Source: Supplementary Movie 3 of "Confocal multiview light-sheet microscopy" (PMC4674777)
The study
The authors add an electronic confocal slit to a light-sheet microscope that can illuminate and image from opposing sides. Only a band of camera lines is active at any instant, and it moves in step with the scanned illumination beam. They test how this affects images of scattering specimens.

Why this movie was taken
It demonstrates the slit working directly on the sCMOS camera sensor. A single plane inside one Drosophila embryo is acquired automatically again and again with increasing slit size. The sequence is therefore a series of slit settings, not a time course of development. The label at the top gives the setting, from "1 pixels Slit Size" in the first frame to "WFD" (widefield detection) in the last. Single greyscale panel; total exposure time is 51 ms at every setting. Every image is scaled to the same maximum intensity, so absolute brightness cannot be compared between frames. The caption does not name the marker; the paper's other single-plane Drosophila images use a fluorescent nuclear histone marker (His2Av), probably also used here. Scale bar 50 µm.

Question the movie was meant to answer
How, if at all, does the image of the same plane depend on slit size?

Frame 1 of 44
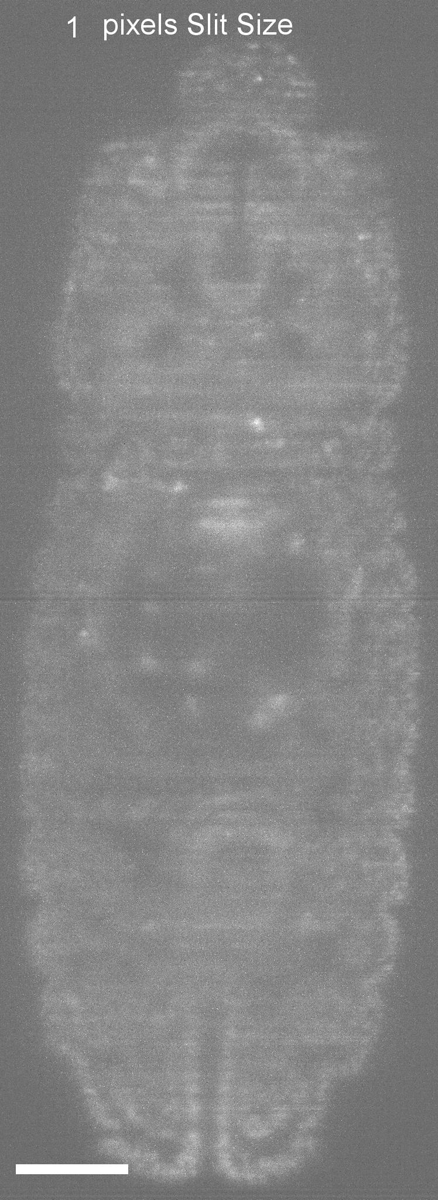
This is a whole Drosophila embryo, about 500 µm long, cut optically along its length. Its scalloped flanks suggest a segmented epidermis, so it is well past gastrulation. At the narrow head end, a midline cleft closing in a U is probably the foregut invagination; a second cleft, lined by tissue, opens at the opposite end and may be the hindgut. The dim central oval is probably yolk-filled midgut, and its few bright patches could be yolk nuclei or autofluorescent yolk.

If the marker is His2Av, a histone variant in chromatin, each nucleus should be a discrete bright body, packed in the epithelia and sparse in yolk. Yolk, lipid and stacked cells bend and scatter both the illumination and the emitted light, so signal from deep nuclei spreads into a haze. The series asks how much of that haze a slit removes, and at what cost in signal. The tissue itself should be essentially unchanged.

At 1 pixel, each line collects light only briefly. The slit should reject most scatter, but few photons remain: surface and gut-lining layers are traceable, while nuclei in the interior are mostly lost in grain. That loss reflects light collection, not absent nuclei.

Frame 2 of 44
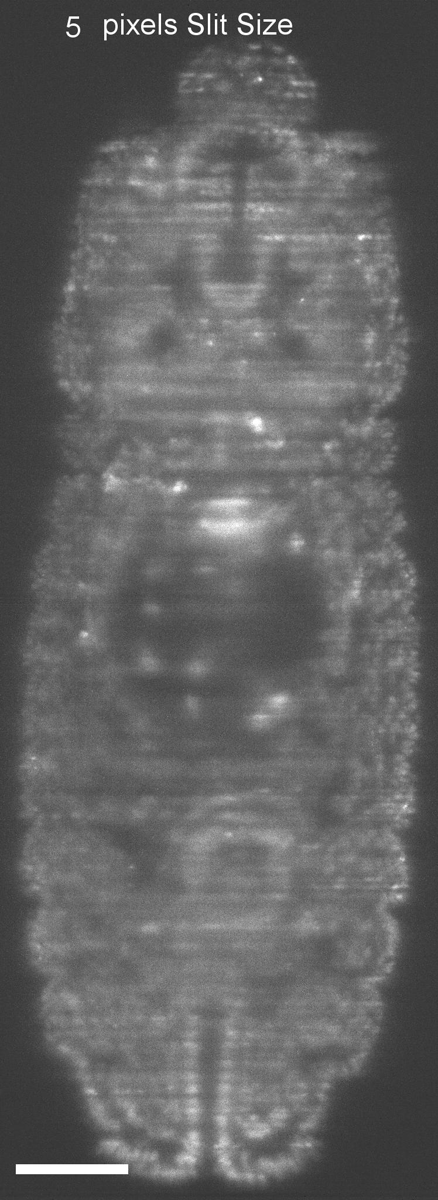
The embryo itself has not changed: the clefts, segment bulges and bright bodies keep their positions, so what emerges here was already present at 1 pixel. With a 5-pixel slit, each camera line collects light for longer, and signal rises above camera noise faster than scattered haze builds up.

The epidermis now breaks into bead-like spots along the flanks and head, and similar beads line the posterior cleft. This is the pattern expected of packed epithelial nuclei carrying a histone marker, and it supports that cleft being an epithelial tube. The central oval darkens against its surroundings, fitting nucleus-poor yolk. Its persistent bright patches are real structures, though yolk nuclei and autofluorescence remain unresolved. Paired dark areas in the head are clearer too, perhaps nucleus-free neuropil or cavities.

Deep nuclei are still mostly blurred. Streaks across the body probably arise where tissue bends or blocks the side-on beam, or where beam and narrow slit are misaligned; they are not anatomy.

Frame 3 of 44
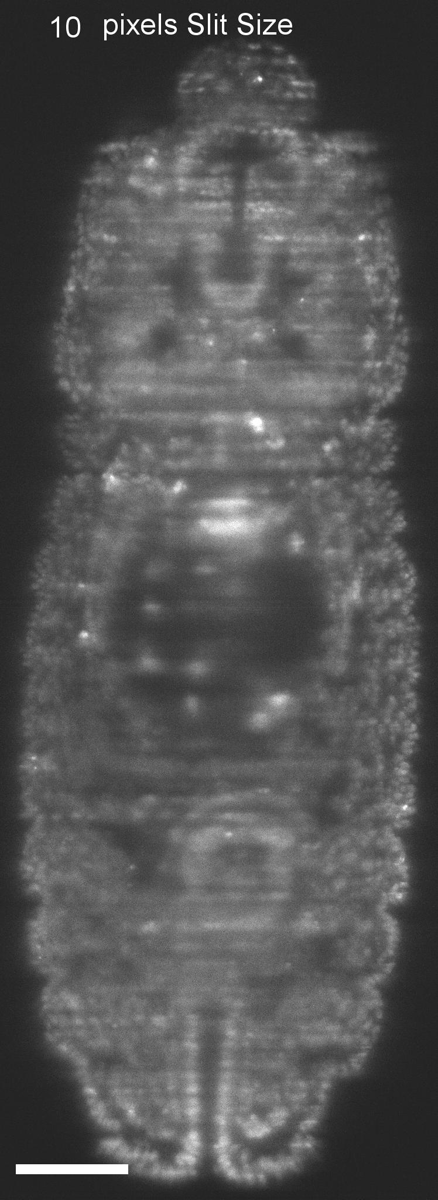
The embryo is unchanged; the 10-pixel slit simply gathers more light from the same nuclei. Epidermal nuclei benefit most, now standing out as separate, closely packed beads several rows deep along both flanks. Their light crosses little tissue, so most of it probably still lands within the slit. The same beaded layer curves around the posterior end and into the cleft without a break. That continuity strengthens the hindgut reading, since the hindgut is known to form from ectoderm folding inward.

The central oval is darker against its rim, as nucleus-poor yolk should be, although part of the overall darkening probably comes from rescaling, as the camera's fixed background shrinks relative to signal. In the interior between head and oval, grain has eased, yet the bright patches are scarcely sharper. Low photon count therefore explains only part of the earlier loss; scattering by overlying tissue, a beam that strays from the active camera lines, or focus could set the remaining blur. The streaks persist at the same places, consistent with tissue bending or blocking the beam.

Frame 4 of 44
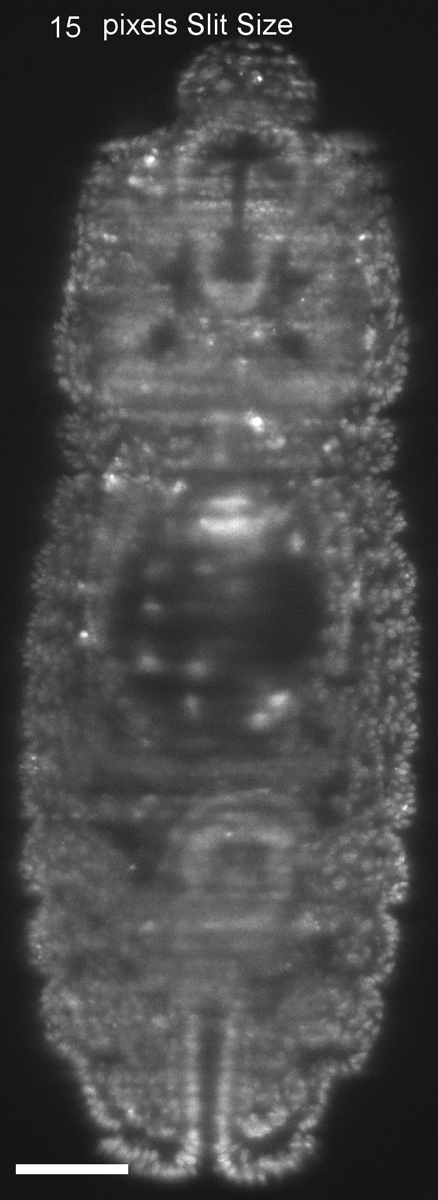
The embryo's tissue is unchanged, but the 15-pixel slit recovers head nuclei that the narrower slit missed. Along the side of the head, epidermal cells that were faint or broken by streaks now show separate oval nuclei, in a thin chain at the surface with others just beneath. Beside the midline cleft, some bright bands resolve into rows of beads, so they contain real nuclei, probably of the foregut or adjacent head tissue.

Many streaks weaken as the slit opens. Shadowing by tissue alone should not depend on slit width, so tissue probably also bends the beam off the active camera lines, and a wider slit tolerates that displacement.

The cleft's U-shaped lining is smoother and less grainy, but its nuclei still merge. Its cells may well be as tightly packed as those at the surface; scattering in overlying tissue, uneven illumination, or too little direct light could each prevent their separation.

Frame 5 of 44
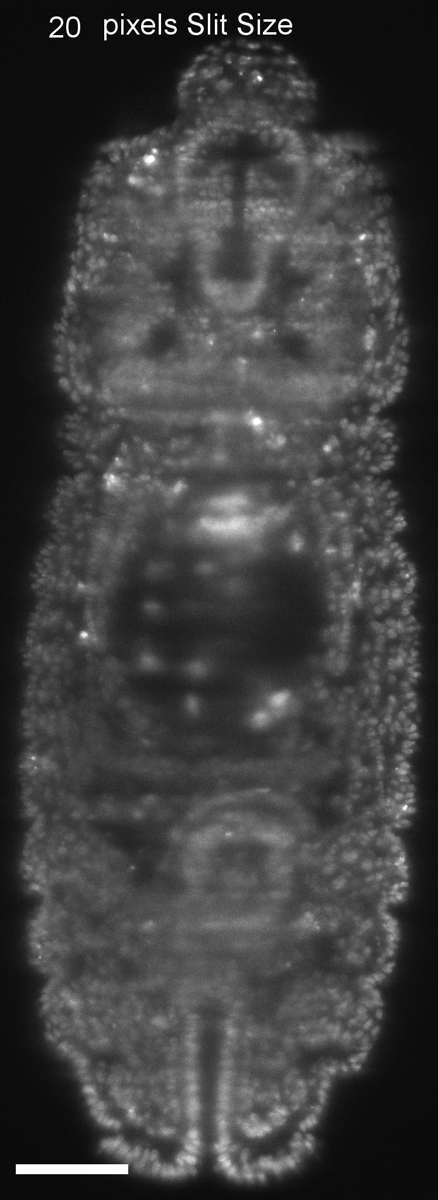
The embryo's anatomy holds still again; the 20-pixel slit mainly restores continuity to head tissue that uneven illumination had cut into bands. Beside the foregut cleft, the beaded nuclei now grade into fainter tissue above and below, and several streaks across the head soften. This supports the idea that tissue bends the beam off the active lines and that a wider slit tolerates it. It also qualifies my last note: those straight "rows" of nuclei are probably partly strips where beam and slit happened to align, within a broader cell-dense wall.

The cleft's lumen, the paired dark areas and the spaces flanking the U remain dark, so extra scattered light has not yet filled these nucleus-poor regions. The U-shaped lining still shows no separate nuclei, although its grain has eased; scattering, or direct light still falling outside the slit, could explain that. Surface epidermal nuclei stay crisp, having little tissue to blur them.

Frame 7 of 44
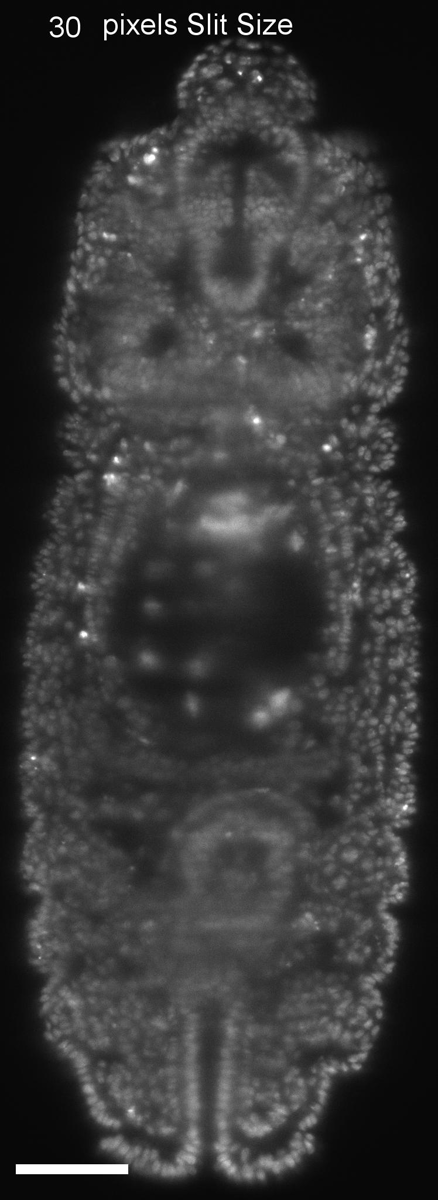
The embryo's cells stay in place, but the 30-pixel slit now resolves the wall around the central oval. Along both sides, what was a smooth band breaks into close-set rungs of elongated nuclei, doubled in places, a palisade beside the nucleus-poor interior. This ordered layer supports the midgut reading; in embryos of this kind the midgut endoderm is wrapped by visceral mesoderm, so the rows are probably one or both of these.

The bright strip across the neck fades into its surroundings, while nuclei beside the foregut cleft appear over a broader area. This strengthens the view that the strips arose from beam and slit misalignment. Compact bright bodies on either side of the neck grow more prominent; they could be condensed nuclei of dying cells, or hemocytes that engulfed them, though autofluorescence is possible.

The patches within the oval stay diffuse, so better light collection does not identify them. Its interior is still dark, with little sign of scattered haze filling it.

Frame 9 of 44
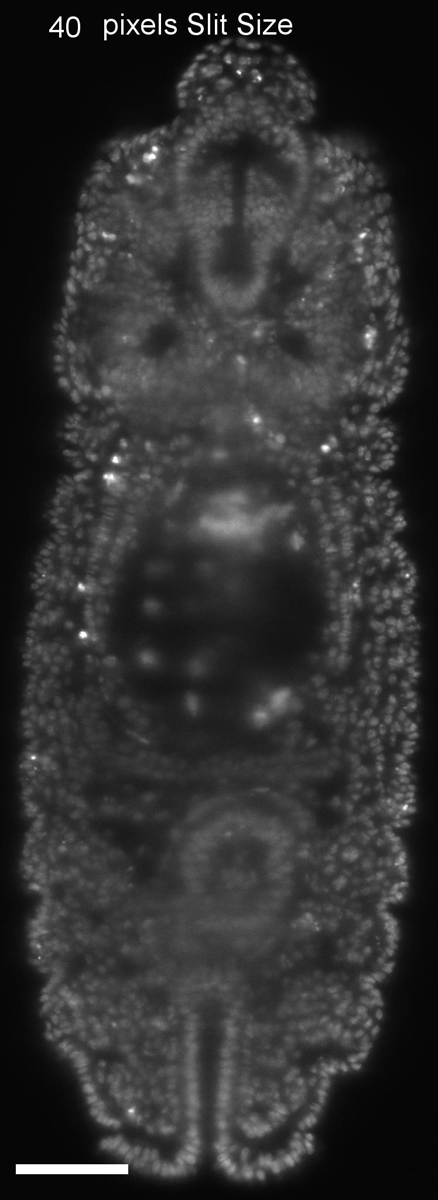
The embryo's tissue is unchanged, but the 40-pixel slit gives a more complete view of the round organ between the midgut and the posterior cleft. A thick wall, faintly beaded as if made of closely packed nuclei, encircles a darker centre, and a fainter arc caps it on the midgut side. This looks like a gut tube cut across, probably hindgut bending through the plane or posterior midgut, with the outer arc perhaps a muscle sheath or a second fold. A single plane cannot show whether it joins the cleft.

The straight bar across its base and the edge of the band at the neck both soften, whereas the curved walls persist. That again separates beam and slit misalignment from anatomy. The double cell row closing the midgut's posterior end also reads more continuously.

Returns are now diminishing: deep head nuclei remain blurred, while the compact neck bodies and surface nuclei barely change. The midgut interior and paired dark head areas stay dark, so scattered haze is still largely excluded.

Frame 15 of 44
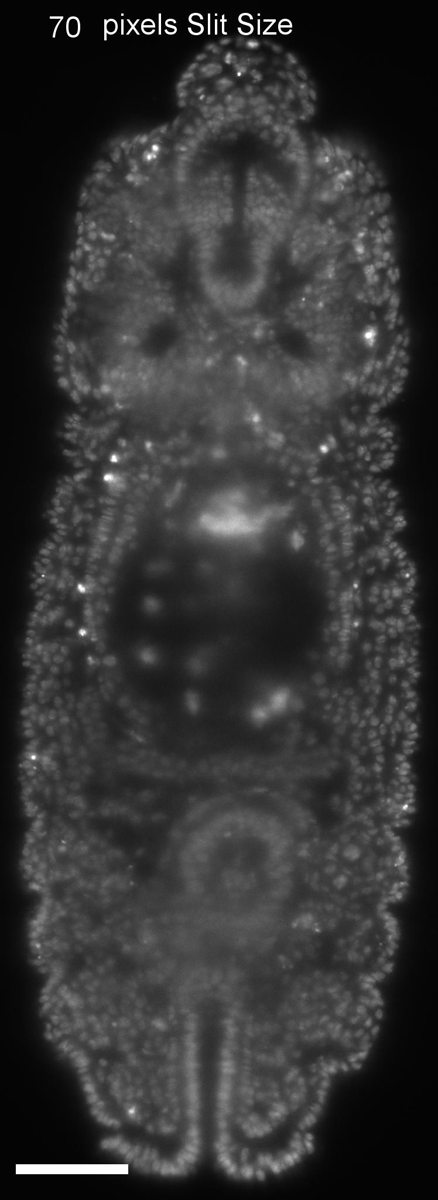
The embryo's anatomy is nearly the same, but from 40 to 70 pixels the balance tips from recovering direct light to admitting scatter. Epidermal nuclei and the midgut-wall palisade stand out best at about 40 to 55 pixels and slightly less by 70. Over the step, the midgut interior gains roughly a fifth in brightness relative to surface nuclei. The yolk and paired head areas still look dark, so the haze is only beginning to build. The foregut's U-shaped wall begins to show close-packed nuclei elongated across its thickness, as in a tall epithelium.

The compact body at the neck nearest the midline fades by about a third relative to surface nuclei, while the large anterior yolk patch stays about as bright relative to the gut wall as before. The patches therefore seem to gain mainly because that body weakens and the image is rescaled. They gain no internal detail, so their identity stays open.

A small bright body also appears behind the pair beside the midgut wall, so bodies may be entering and leaving the imaged plane. The others stay within about 1 µm, giving no clear sign of the crawling expected of migrating hemocytes, though the series may be too brief to show it.

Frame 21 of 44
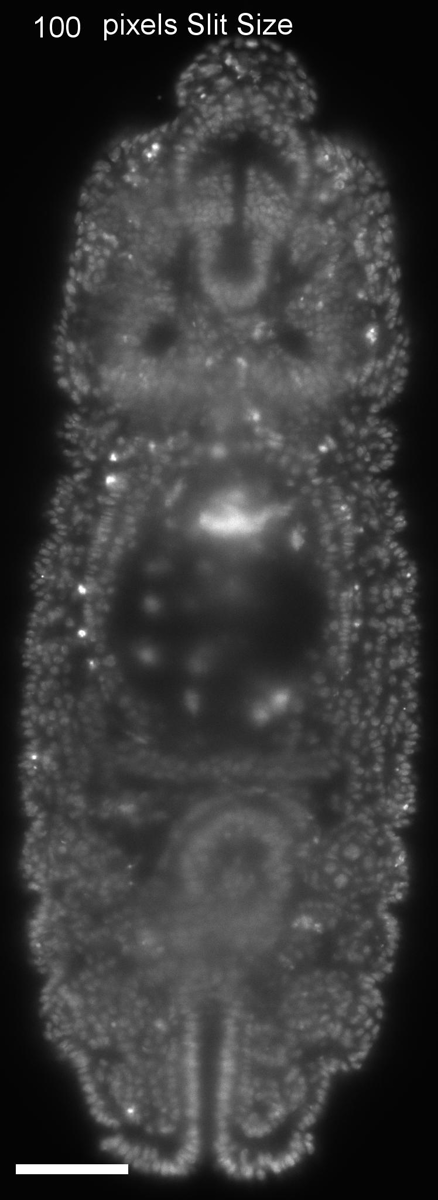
Scattered light now builds steadily in the embryo's nucleus-poor spaces as the slit opens from 70 to 100 pixels. The midgut interior gains about a quarter in brightness relative to surface nuclei, and nuclei in the epidermis and midgut palisade lose roughly a tenth of their contrast. They remain separable, and the midgut interior and paired head areas are still darker than the tissue around them, so the cost is gradual and easy to miss by eye.

Not every local difference fits a wider slit, however. The compact bodies at one side of the neck fade more than those opposite, and one in the lateral head also dims. Meanwhile, the small body behind the pair beside the midgut wall brightens and shifts about 1.7 µm backward, and one in the opposite neck row shifts about as far toward the midline, while nearby nuclei move less than 0.2 µm. These bodies are probably moving relative to the tissue, in depth or within the plane. Hemocytes could do this, but so could a slanted object crossing the plane.

The yolk's anterior patch brightens slightly more than the gut wall, without gaining detail; its identity remains unresolved.

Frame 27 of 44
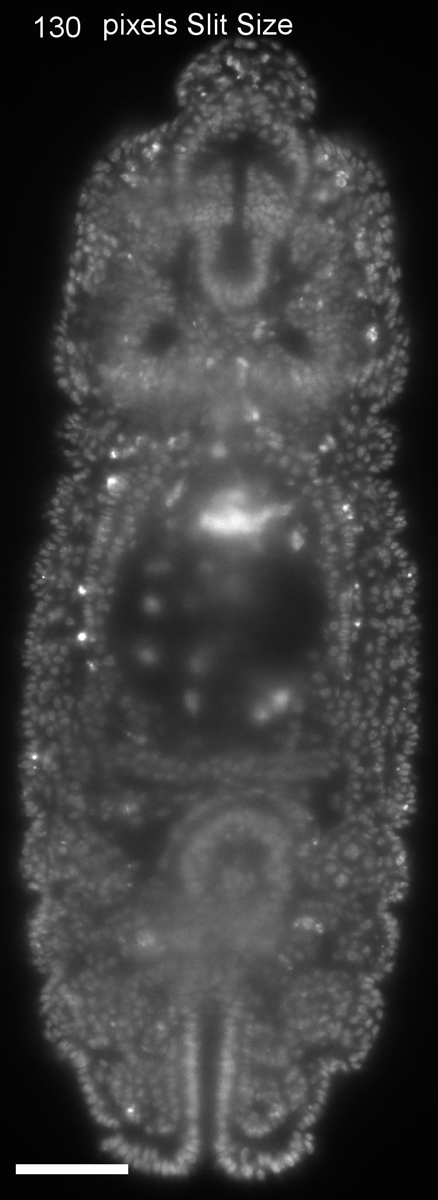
Scatter keeps accumulating in the embryo from 100 to 130 pixels, and the wider slit reveals no new anatomy. The midgut interior rises by nearly another fifth relative to surface nuclei. Epidermal nuclei and the midgut palisade remain separable with slightly less contrast, and the yolk stays darker than its wall.

The clearest local changes are in the compact bodies, and they run in opposite directions. Two beside the midgut wall brighten gradually, while the bright pair at the neck on the same flank weakens. A wider slit should not brighten one compact body while dimming another, so this supports movement through the imaged plane. Beside the opposite midgut wall, the brightest body creeps about 1.6 µm backward, although nearby nuclei shift by less than 0.2 µm. It therefore moves relative to its neighbours. A hemocyte carrying debris could do this; a dying cell pushed along between tissues, or an object crossing the plane at a slant, could look the same.

The diffuse anterior yolk patch remains bright and blurred without gaining nuclear detail. Its limit is therefore probably scattering or thickness out of focus, rather than too little light.

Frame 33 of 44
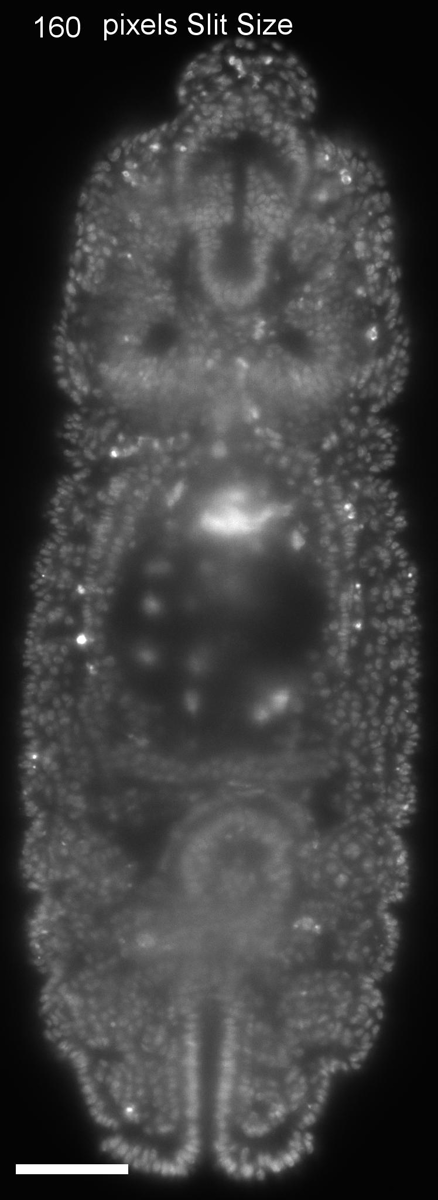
The embryo's layers hold their places from 130 to 160 pixels, but one compact body at the front corner of the midgut wall fades step by step until it is barely brighter than the nuclei around it. Palisade nuclei beside it stay separate. General bleaching or added haze should not single out one body this way. It is probably leaving the imaged plane, carried by slight tissue movement or by its own motion in depth; it makes no clear sideways move before it is lost.

The brightest body, farther back along the same flank, instead stays bright and creeps on by about 1.4 µm backward while the nuclei around it hardly shift. Two neighbours behaving so differently suggests that bodies move separately rather than with one drifting sheet of tissue.

Nearby, the row of bright bodies across the neck becomes slightly more continuous, while the double cell row closing the midgut's posterior end softens. Time and slit width are partly confounded here. The midgut interior rises only slightly against surface nuclei in this step and its anterior patch stays diffuse, so little further scatter is added.

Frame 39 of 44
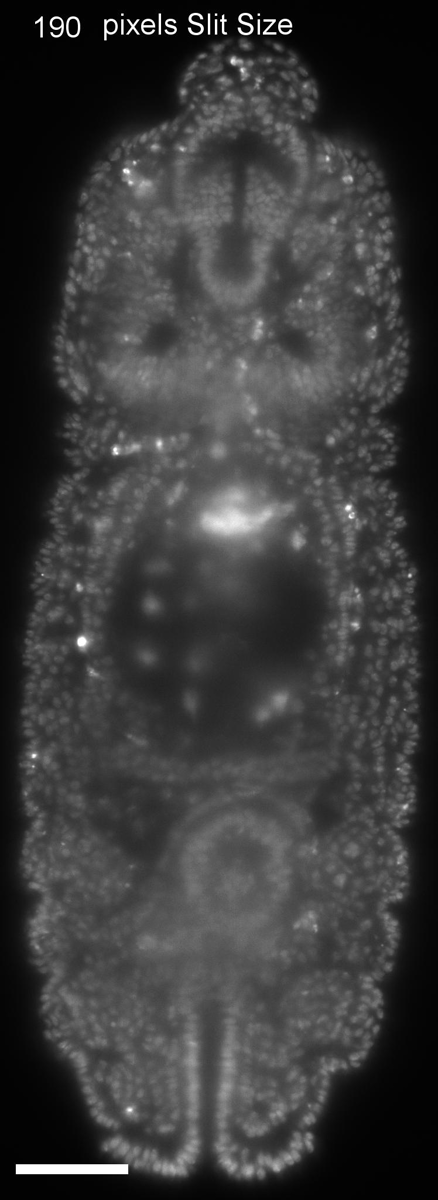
The embryo's tissue layers stay in place from 160 to 190 pixels, but compact bodies keep entering, leaving or sliding within the imaged plane. Across one side of the neck, separate spots join into a short bright row, whose inner member shifts about 1.4 µm toward the midline. In the head on that same side, a blurred patch grows beside a bright cluster, while a body in the opposite lateral head fades. The brightest body beside the midgut wall creeps another 1.1 µm or so backward. Neighbouring nuclei shift by less than 0.3 µm, so the bodies are probably moving on their own rather than changing with the slit. Dying cells or hemocytes carrying debris could both look like this; in other work, embryonic macrophages stay highly motile while carrying corpses [PMC7612538].

The midgut palisade on the flank opposite that neck row reads more clearly as paired rows, while the posterior midgut wall stays soft, a mixed pattern that scatter alone would not produce. Some tissue has probably shifted slightly through the plane.

The yolk and foregut lumen remain darker than their walls, and this step adds hardly any further haze relative to surface nuclei.

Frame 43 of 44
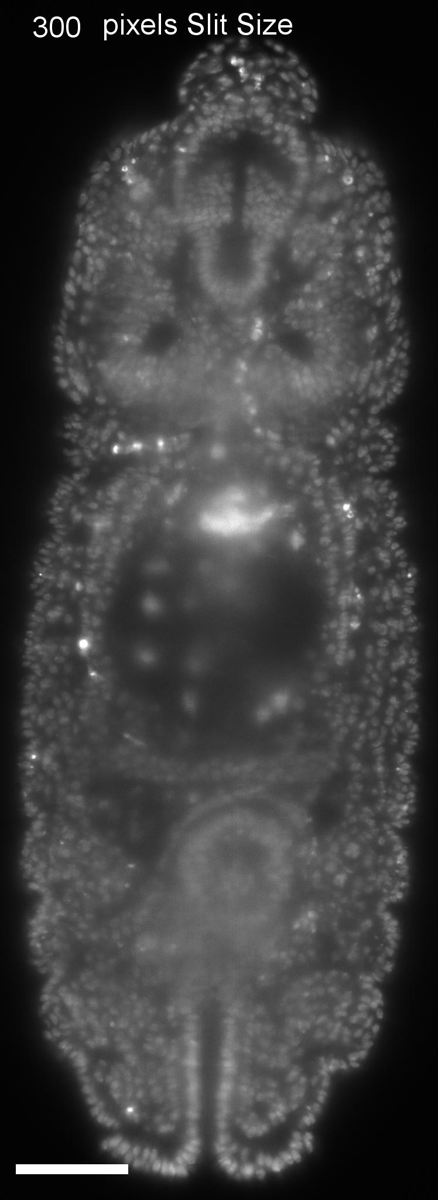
The embryo's gut and epidermis keep their layout from 190 to 300 pixels, but several small bodies continue to move slowly. The brightest one, beside the midgut palisade, creeps about 1.1 µm, backward and now also toward the gut. In the neck row, the middle body shifts about 1 µm, mostly toward the midline, and sharpens from a smear into a compact spot, while its inner neighbour moves about 0.7 µm the same way. Nearby nuclei shift by 0.2 µm or less. These could be hemocytes carrying debris or dying cells carried along between tissues; the shape of each body gives no leading edge by which to recognise crawling.

Scatter resumes its rise with this large step. The midgut interior becomes about a fifth brighter relative to surface nuclei, most visibly around its anterior patch. The ring-like gut section loses some contrast between its wall and darker centre, and the arc capping it is no clearer, as expected if haze is filling the section. Surface nuclei remain distinct but lose a little contrast too.

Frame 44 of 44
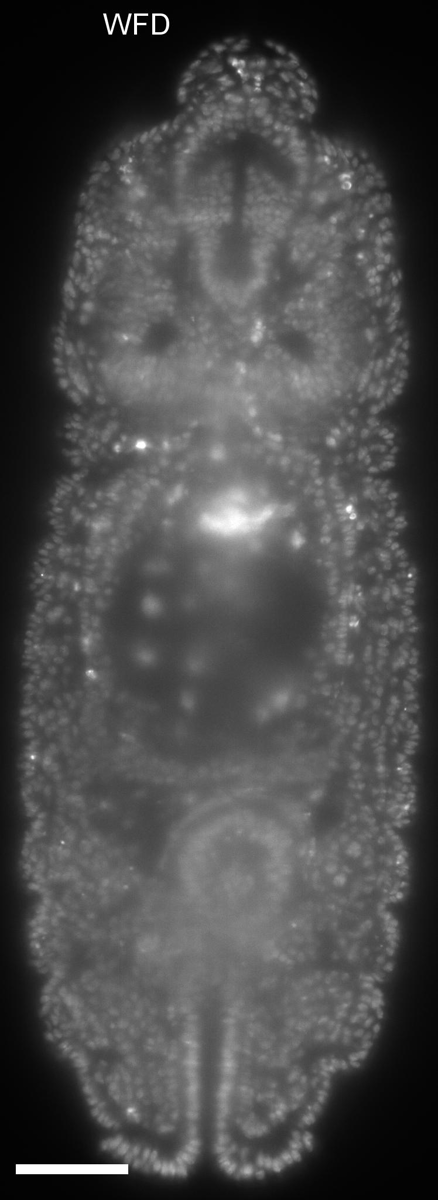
The embryo's gut and epidermis keep their layout, but without a slit, light scattered by yolk and tissue now visibly fills nucleus-poor regions. The midgut interior jumps by about half in brightness relative to surface nuclei and stands out less from its wall, whose posterior nuclei blend together. The ring-like gut section flattens in the same way. Losing the brightest body could raise overall brightness through rescaling, but would not by itself flatten this contrast. Epidermal nuclei lose about a quarter of their contrast as well, much like the palisade, yet stay separable because they started with more.

Movement still contributes. The brightest body beside the palisade fades to a smear while its neighbour becomes more compact; the neck row shrinks to one dominant spot, and a lateral head body becomes a close pair. Fine nuclear detail changes as much here as over roughly six or seven earlier steps, so this image probably followed a longer pause or a small shift of plane.

Across the series, very narrow slits lose direct light from nuclei and slits of about 40 to 55 pixels recover it with least haze. Wider slits admit haze gradually, and widefield detection admits most.

